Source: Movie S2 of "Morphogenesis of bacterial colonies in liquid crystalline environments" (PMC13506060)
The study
The authors grow nonmotile bacteria in a nematic liquid crystal, a fluid whose elongated constituents align along a common direction (the director), and ask whether this order affects colony form, combining microscopy with mechanical theory.

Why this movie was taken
It is the liquid-crystal condition, to be compared with growth in LB without liquid crystal (Movie S1). E. coli W3110 lacking flhDC (nonmotile) grow in LB with 15 w/w% disodium chromoglycate (DSCG), in a sealed PDMS channel about 25 µm high, at 30 °C. The glass was rubbed to impose one overall director orientation. Green: constitutive cytoplasmic GFP, marking cells. Grey: transmitted light, apparently between crossed polarizers as in the matching figure, where brightness reports local reorientation of the director. Single panel, confocal; whether one plane or a projection is not stated. Printed clock 0 to 720 min, 241 frames, so about 3 min apart if evenly spaced. Scale bar 50 µm.

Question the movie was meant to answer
How are the cells arranged as they proliferate in a nematic liquid crystal, does that arrangement change over time, and what happens to the surrounding director?

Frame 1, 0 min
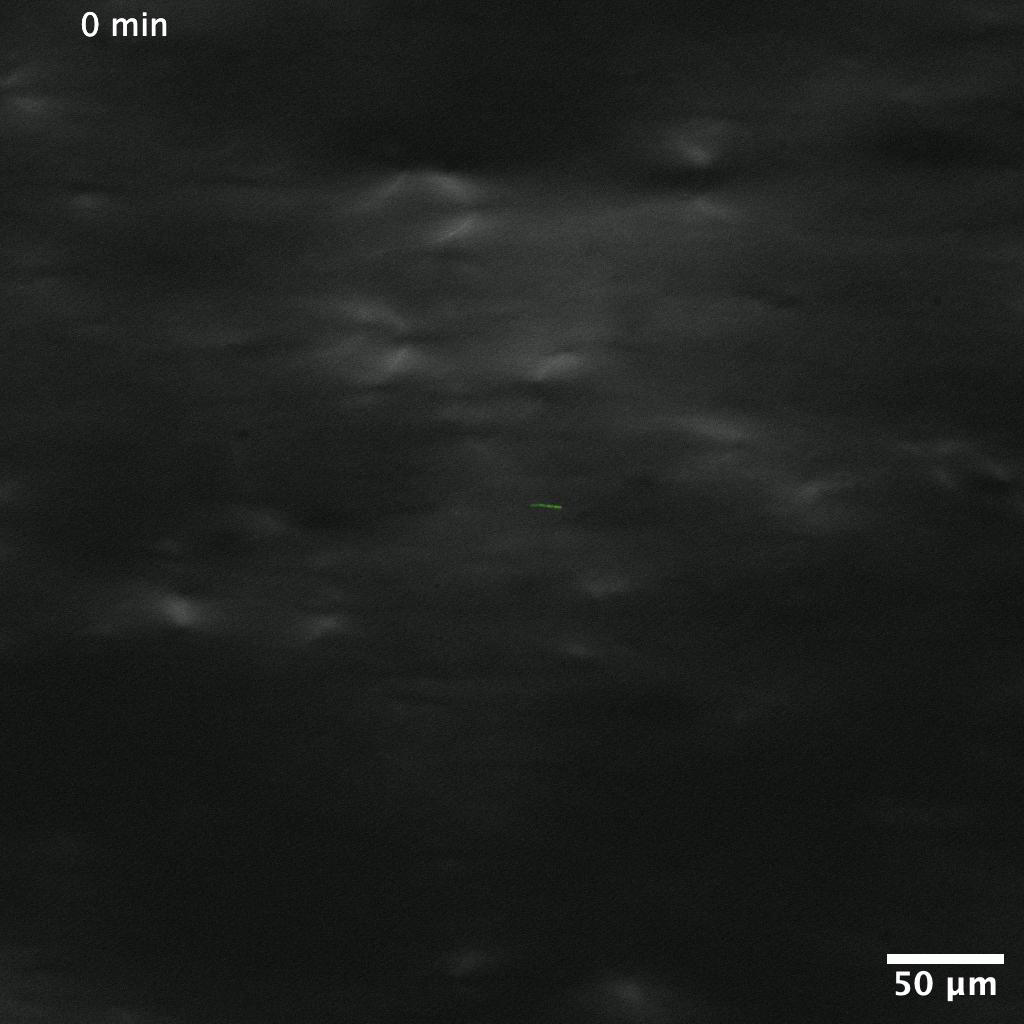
*E. coli* is a rod that elongates along its long axis and divides at mid-cell, so its daughters are born end to end. In ordinary liquid, nonmotile daughters can tilt, buckle apart and drift away. Here they grow in DSCG, whose disc-like molecules stack into long aggregates that share one direction, the director. Bending that order costs elastic energy, so a rod lying along the director disturbs it least, and a rod turned across it should feel a restoring torque. Without flhDC the cells build no flagella, which leaves growth, division and passive forces to shape the colony. The experiment asks whether that elasticity keeps descendants in line, and whether growth eventually pushes back on the director.

At the start, the GFP-marked founder is a single thin line about 13–14 µm long and one cell wide. That is long for one *E. coli*, and its faint segmentation suggests a short chain of perhaps four cells, although an undivided filament is possible. It lies nearly parallel to the streaks in the medium, probably the rubbed director. The surrounding nematic is mostly dark, as expected for uniform alignment between crossed polarizers. Scattered brighter patches lie away from any cells, so they are pre-existing distortions rather than effects of growth.

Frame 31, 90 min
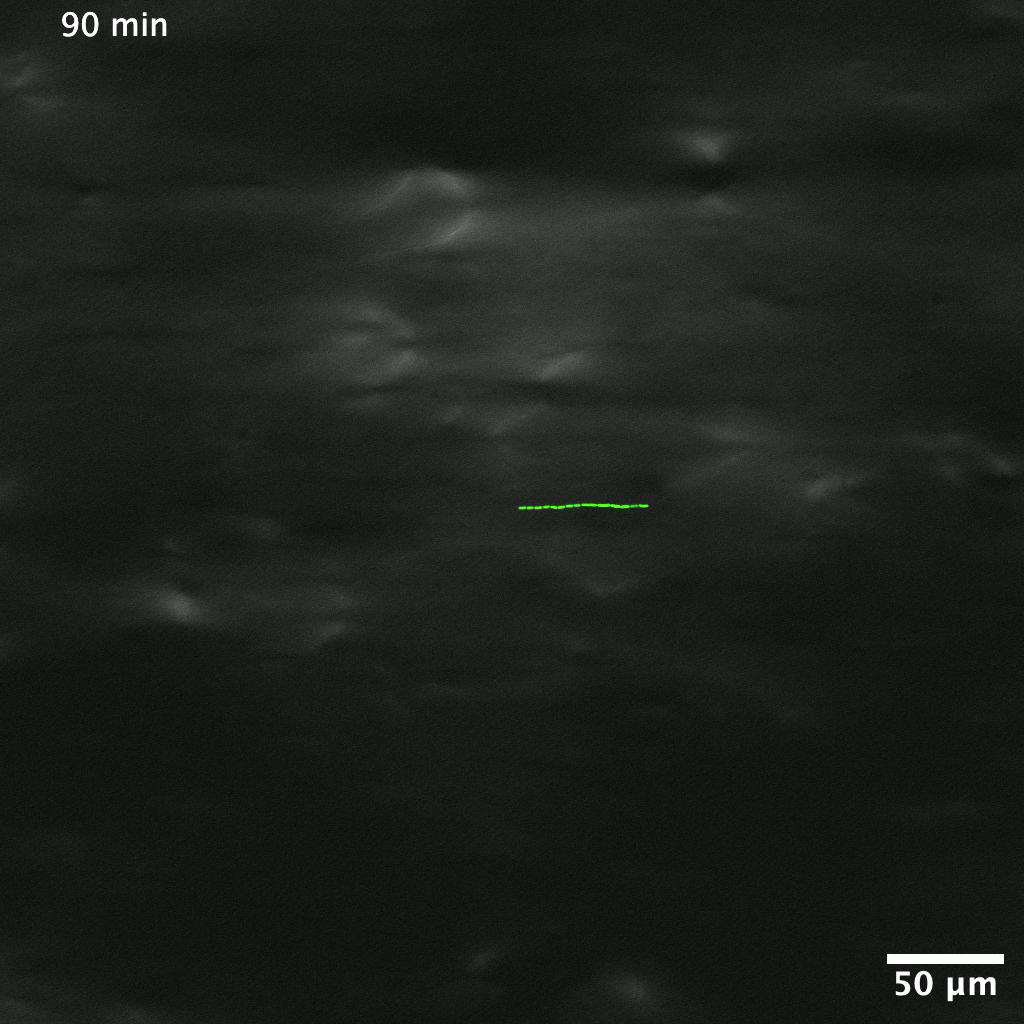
The descendants grow exponentially as a single file along the director. The chain lengthens smoothly from about 13 to 55 µm, a doubling every 40–45 min, and adds more length per interval as it grows. That means cells all along it are elongating, not just those at the ends. The GFP line now shows roughly 15 cell-length segments, which fits two rounds of division from about four cells and makes an undivided filament unlikely.

No daughter has slipped sideways. Nematic elasticity probably turns tilted cells back into line, although incomplete daughter separation or crowding forces from the DSCG aggregates could also hold them end to end. The chain bowed slightly around 30–45 min and undulated at 60–75 min, then straightened, perhaps because drag on its ends compresses it while the nematic resists bending. GFP brightened unevenly before evening out, so cells coming into focus may explain part of the rise. No new bright zone flanks the chain, so any director distortion remains too small to see.

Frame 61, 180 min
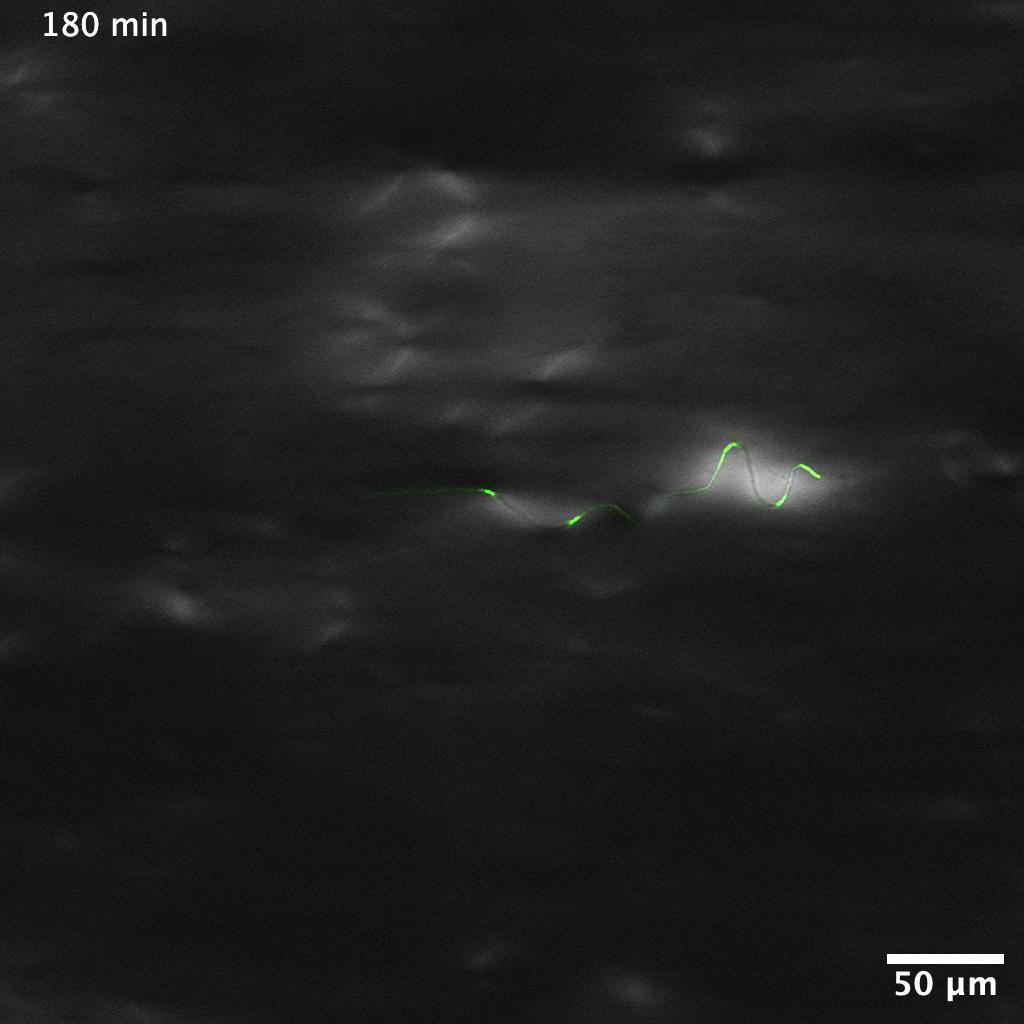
Growth has outrun the nematic's ability to keep the file straight, and the chain has buckled. It lengthened nearly straight to about 160 µm by 150 min, when its leading end reached a pre-existing distortion and stopped: from 153 to 180 min that end stayed within about a micrometre or two. Right behind it the chain bent sharply from 153–156 min, and a second, gentler set of bends followed in the other half from about 165 min. The contour reached at least 245 µm by 180 min, still close to a 40–45 min doubling, so much of the new length now goes into folds. GFP is bright at some bends and faint between them and toward the far end, so the buckles probably also leave the focal plane; the mid-chain gap may be defocus rather than breakage, and the true position of the far end is uncertain.

Each extending cell pushes its neighbours against drag, so compression should rise with chain length; growing *Bacillus subtilis* chains also buckle at a critical length set by friction [PMC6533293]. Here the stalled end, perhaps stuck to the glass at the distortion, probably added resistance and set where folding began. The director now responds: new bright zones surround both buckled regions, strongest at the steepest folds, showing that tilted cells reorient the nematic around them.

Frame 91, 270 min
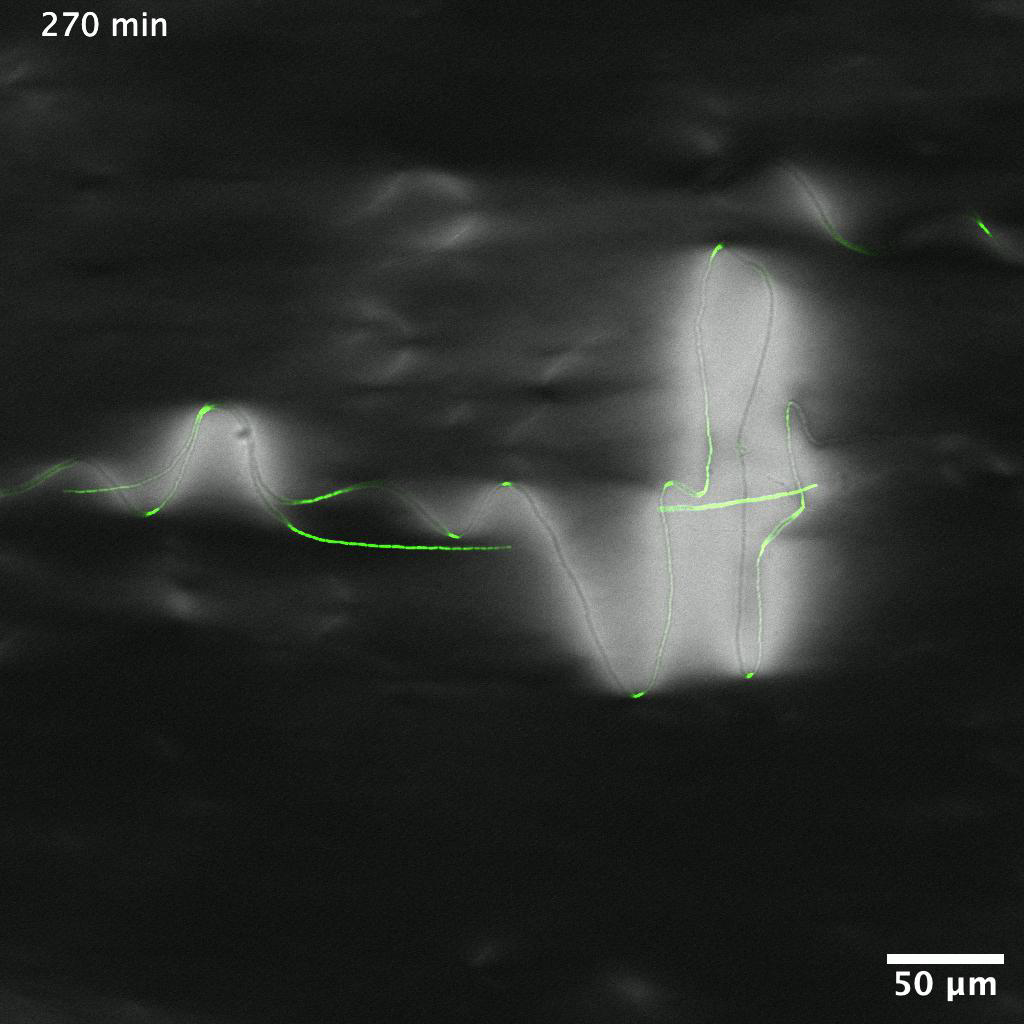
The chain now breaks as well as folds, and the freed pieces fall back along the director. Growth still goes mostly into deep folds, whose arms run nearly across the director and span about 190 µm from tip to tip by 270 min, while the original leading end stays fixed in place. The gentler bends in the other half were released between 186 and 195 min: that half straightened, its free end shot outward by about 60 µm in 9 min, faster than growth alone, and the bright nematic around the bends went dark. From about 204 min it buckled again.

Between 213 and 216 min the chain probably snapped at its last crest. The terminal piece, about 25 µm long, swung from crossing the director to lying along it, its outer tip still fixed, then grew to about 67 µm by 270 min. Between 246 and 249 min an arm in the outer half parted too; its two free ends sprang back into long strands that overlap along the director, and the bright nematic around that fold darkened within one frame. These recoils suggest that folds store elastic energy and that the nematic still pulls free strands into line.

Around the unbroken folds the reoriented nematic has widened into one bright block. Uniform 90° rotation would look dark, so the director probably twists between the folds and the rubbed glass. Near the end of the interval separate cells also appear nearby, of unknown ancestry.

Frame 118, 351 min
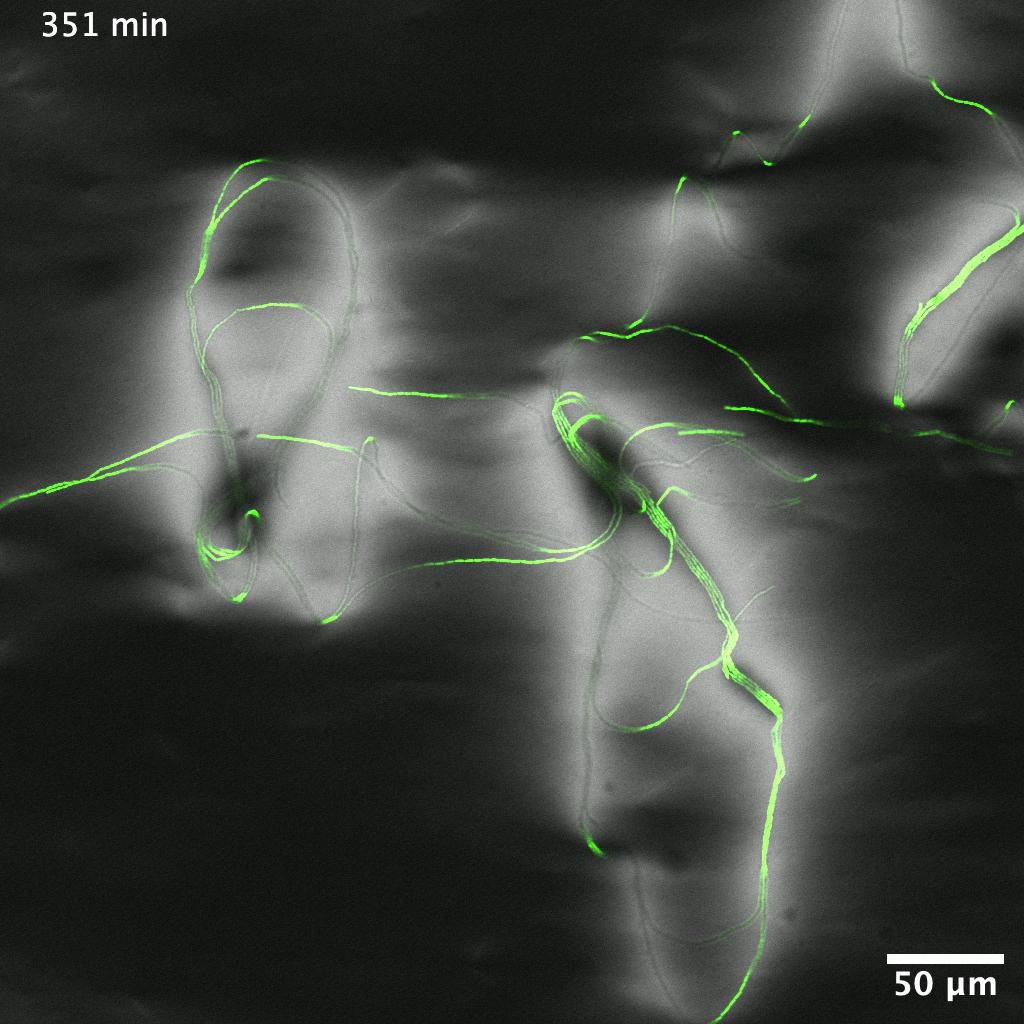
The colony is changing from a folded single file into multi-strand cables, so cells now lie beside one another as well as end to end. Breakage opens the way: between 273 and 276 min an arm of the deep folds parted near its middle, its lower half collapsed against the neighbouring fold, and by 282 min its upper half had swung away. Strands that met at the fold crossing zipped together, forming a short oblique bundle about four strands wide by 303 min that later thickened and lengthened. The apparently separate cells beyond it prove to be visible parts of another folded chain. At 312 min the swung-away arm met this chain and packed along it, and a further strand joined by about 321 min, so side-by-side packing can form between strands that were far apart and not just between fresh daughters.

This packing probably reflects depletion attraction from DSCG aggregates, sharing of the nematic distortion, or both; growth and fold collapse bring strands into contact. Growth still feeds folds: one loop extended from about 45 to 190 µm, while free-ended strands outside the cables largely run along the director.

The once-uniform bright block is now split, with dark zones beside bundles. There the director may lie near a polarizer axis, although thick bundles could also scatter light.

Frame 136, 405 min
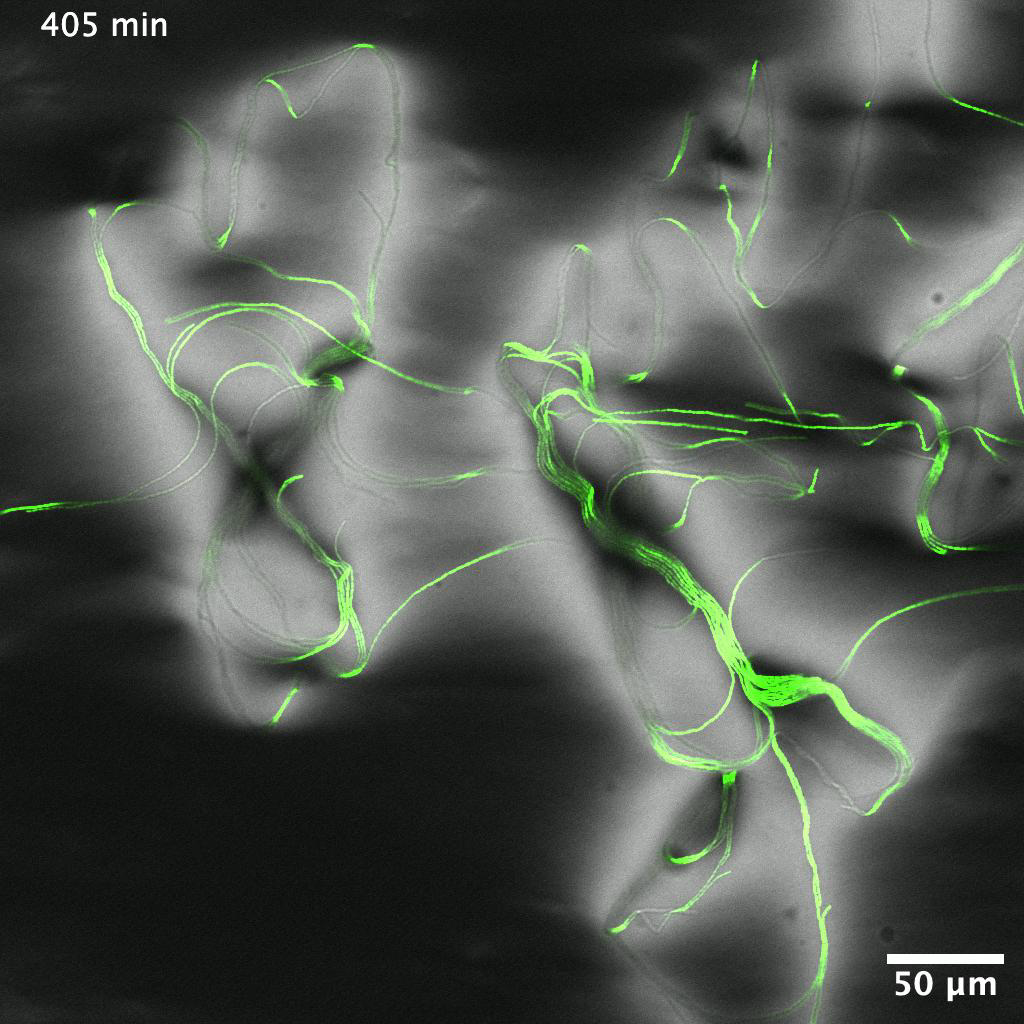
Buckling now operates on whole cables as well as single files. The main cable roughly doubled in width, from about 5 to 10 µm, as its strands grew and neighbours joined, and its straight upper part became wavy by 405 min. Its cells elongate together, so compression probably builds along the entire bundle. At its sharpest kink, most strands appeared to part around 354–357 min, then overlapped and packed into a thick knot by 363 min, consistent with broken strands sliding past each other, though out-of-plane folding is possible. Beyond the knot, the cable doubled back into a hairpin.

Single strands bow out from the cable as arcs, and several gathered into a second bundle by 405 min, so side-by-side packing recurs at new contacts. A strand lying along the director buckled across it between 378 and 405 min, showing that initial alignment offers only temporary protection.

Bright, reoriented nematic spreads with the folds, while cell-free regions stay largely dark, so the rubbed glass still sets the director away from the colony.

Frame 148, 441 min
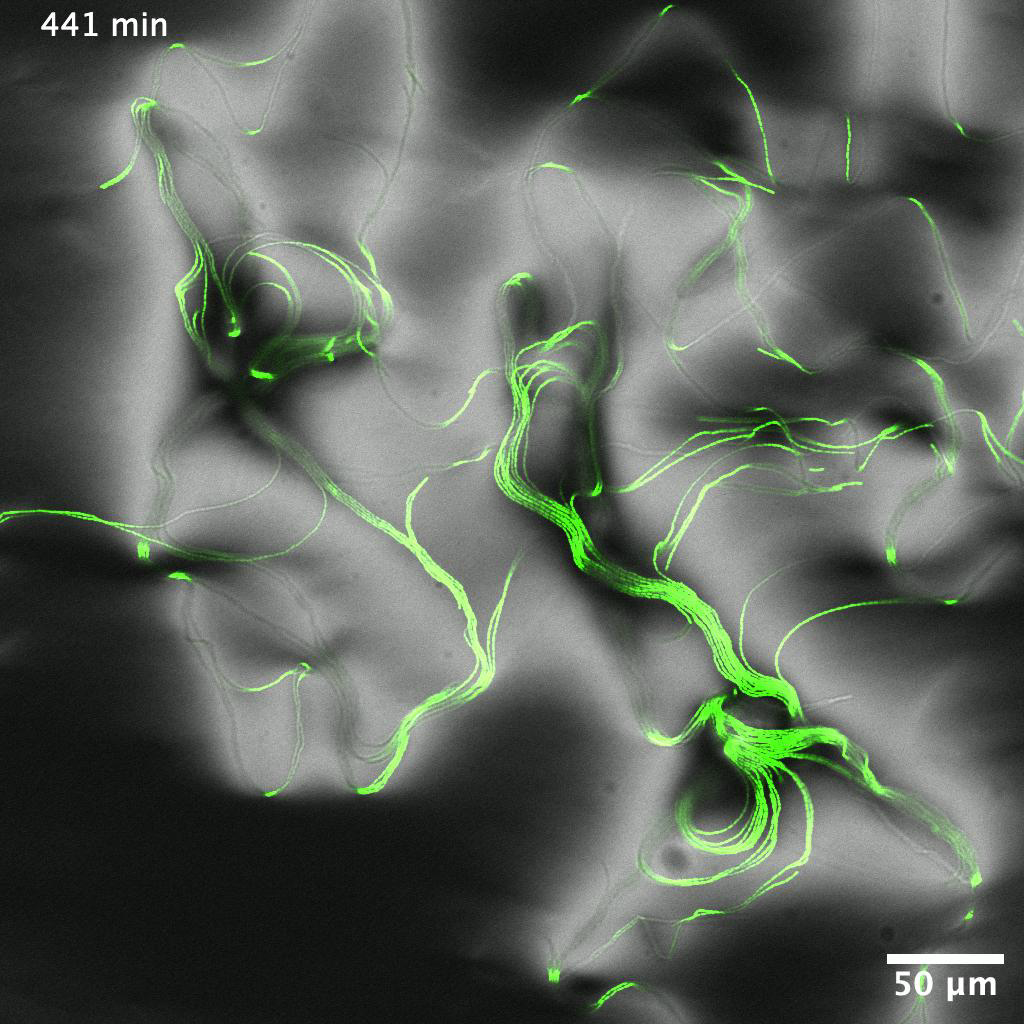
The cables now behave like growing elastic beams: cells elongating together load the whole bundle until it buckles, folds and probably snaps. Above the knot, the main cable's waviness deepened into an S-bend by 423 min. There it thinned to a few faint strands and by about 432 min had parted into two blunt ends. The upper end then pushed on past the lower stump and lay alongside it, still a few micrometres apart, at 441 min. Such sliding is what a broken, still-growing cable should do, although faint strands leaving the focal plane could have carried part of the link. Below the knot, strands were gathered into a thick, nested hook from about 414 min, which shows that a multi-strand bundle can curl as one unit.

Packing also continues. In the neighbouring chain, the folded strands zipped into a longer diagonal cable whose far tip advanced about 50 µm, and a sharp kink formed along it by 441 min. Strands that lay straight along the director until about 417 min became wavy and splayed apart, again showing that alignment gives way as growth continues.

Dark zones now line several cables inside the bright nematic, so the director is probably being turned locally by the bundles, though scattering could contribute.

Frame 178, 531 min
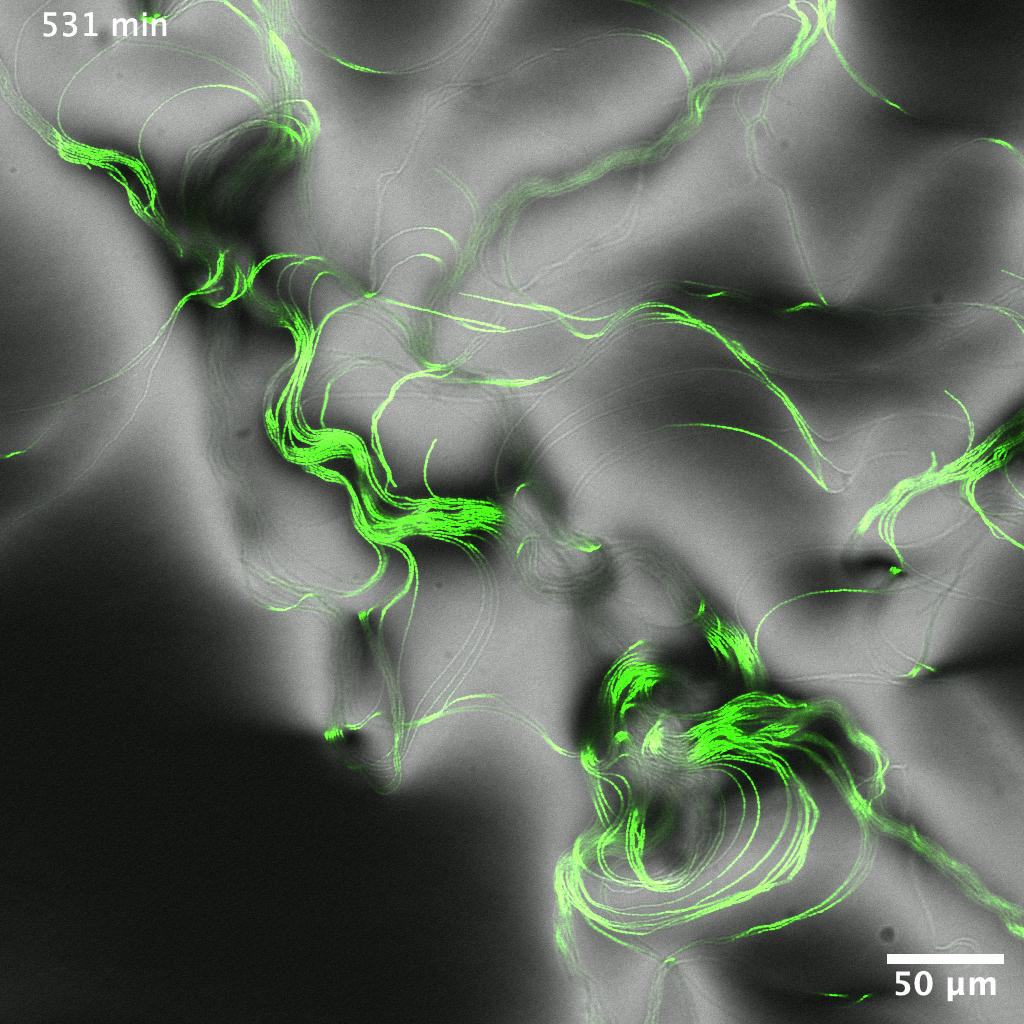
Cables are now merging into a branched network, and the network buckles as a whole. The parted main cable closed by overlap: its upper end slid along the stump above the knot and packed side by side with it by 450 min, so growth turned a probable break into a thicker junction. The neighbouring cable swung against the main one and zipped along it by about 450 min. The merged bundle curved smoothly at 471 min, then deepened into tight waves by 501–531 min as its cells kept elongating, so joining thickens a cable without sparing it from compression.

Growth also goes into the third dimension. The bright bundle faded where it joins the cable to the knot from about 460 min and ends bluntly from 486 min, but transmitted light shows looped strands continuing beyond it, so cells have probably left the confocal plane rather than broken away. Another thick, defocused cable assembled beyond the main one from 456 min and became wavy.

Below the knot, the hook grew from about 75 to 110 µm across as its strands spread into nested loops. Reoriented nematic surrounds the network, while the cell-free region remains dark, still probably held by the rubbed glass.

